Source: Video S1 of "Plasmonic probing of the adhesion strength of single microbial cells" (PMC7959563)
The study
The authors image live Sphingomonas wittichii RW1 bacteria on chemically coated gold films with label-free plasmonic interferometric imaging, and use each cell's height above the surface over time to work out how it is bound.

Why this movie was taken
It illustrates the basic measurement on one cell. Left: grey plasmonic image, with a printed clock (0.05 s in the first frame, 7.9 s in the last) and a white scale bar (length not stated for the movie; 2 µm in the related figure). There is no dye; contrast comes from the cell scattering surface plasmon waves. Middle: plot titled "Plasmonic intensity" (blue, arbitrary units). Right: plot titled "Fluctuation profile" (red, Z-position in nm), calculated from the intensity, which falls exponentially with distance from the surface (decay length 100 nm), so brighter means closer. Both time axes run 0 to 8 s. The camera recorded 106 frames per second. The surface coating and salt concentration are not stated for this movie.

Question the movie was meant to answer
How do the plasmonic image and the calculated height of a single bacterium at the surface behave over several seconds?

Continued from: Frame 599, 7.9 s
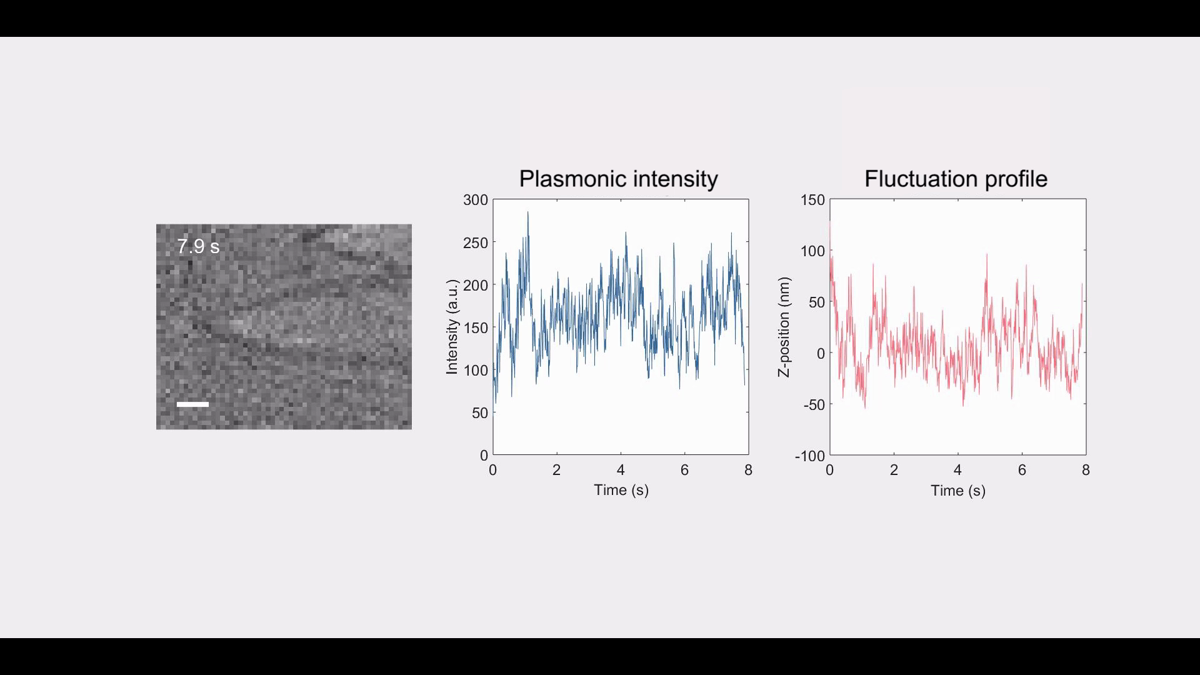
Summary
A single *Sphingomonas wittichii* RW1 cell hovers above coated gold, probably held by flexible surface polymers or appendages while water molecules jostle it. Attraction and tethers would keep it near; repulsion or compressed polymers would resist closer approach. It starts far out and scatters weakly (0.05 s, first height reading near 130 nm), then swings between about -55 and 85 nm of relative height until about 2 s, with its deepest approach near 1.1 s. From 2.4 to 3.4 s it mostly stays between -30 and 45 nm. It stays closer from about 3.7 to 4.7 s, with outward wobbles such as that at 4.39 s, then moves out to somewhere between 60 and 95 nm before 5 s. It ranges widely until about 6.4 s, keeps mostly close from 6.5 to 7.7 s, and is moving out again at 7.9 s. It stays over the same spot throughout. A soft hold, perhaps with brief extra contacts, explains this, but the movie identifies neither the tether nor its forces.

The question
The plasmonic image brightens and fades repeatedly as the bacterium's calculated height falls and rises, over about 150 nm after the first reading, with no lasting trend after the initial approach. The movie shows this behaviour clearly: the pattern is faint at 0.05 s, strong at 1.17 and 6.21 s, and weak again at 7.9 s, always from nearly the same point. The two traces broadly mirror each other because height is calculated from intensity, so their agreement does not independently confirm the height. Some brief plotted peaks differ by 30-40 nm from what the plotted intensity implies (near 4.9 and 6.15 s), so single extremes are uncertain. Zero lies close to the cell's own typical intensity and is a reference, not contact. How the cell is bound is answered only partly. The large swings resemble the cell labelled "unstable adhesion" in the study's second movie. They differ from its stably adhered cell, which stays within a few tens of nanometres, and from its repelled cell, whose pattern appears only briefly. This suits a soft, mobile attachment, but one cell cannot establish adhesion strength.

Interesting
1. The cell seems to alternate between close and looser spells (3.7-4.7 s, then 6.5-7.7 s). Polymer bonds might form and release; in other adhering bacteria, tethers that detach and re-attach are proposed to explain positions that stay correlated for tenths of a second (PMC5491521). Slow motion on one tether could look similar, and the heights here form a single broad peak. Confidence is low, with only two examples. Minutes-long recordings, state-switching analysis, killed cells and polymer-removing enzymes would test this.

2. Inward excursions repeatedly turn near -40 to -55 nm, while outward ones reach farther. Repulsion or compressed polymer could set a floor, but the logarithmic conversion also exaggerates outward noise, and the intensity itself varies almost symmetrically. Confidence is low. Height distributions at different salt concentrations, with a noise control from a rigidly fixed particle, would help.

3. A neighbouring scatterer comes and goes between about 0.5 and 1.12 s, and one appears at 7.85 s at a slightly different place while the main cell fades. The main cell persists, whereas these visits are brief, rather like the repelled cell of the second movie. Other cells may visit the surface independently; confidence is moderate for independent motion, low for cell identity. Simultaneous bright-field imaging and tracking over a wider field would identify these visitors and measure how long they stay.

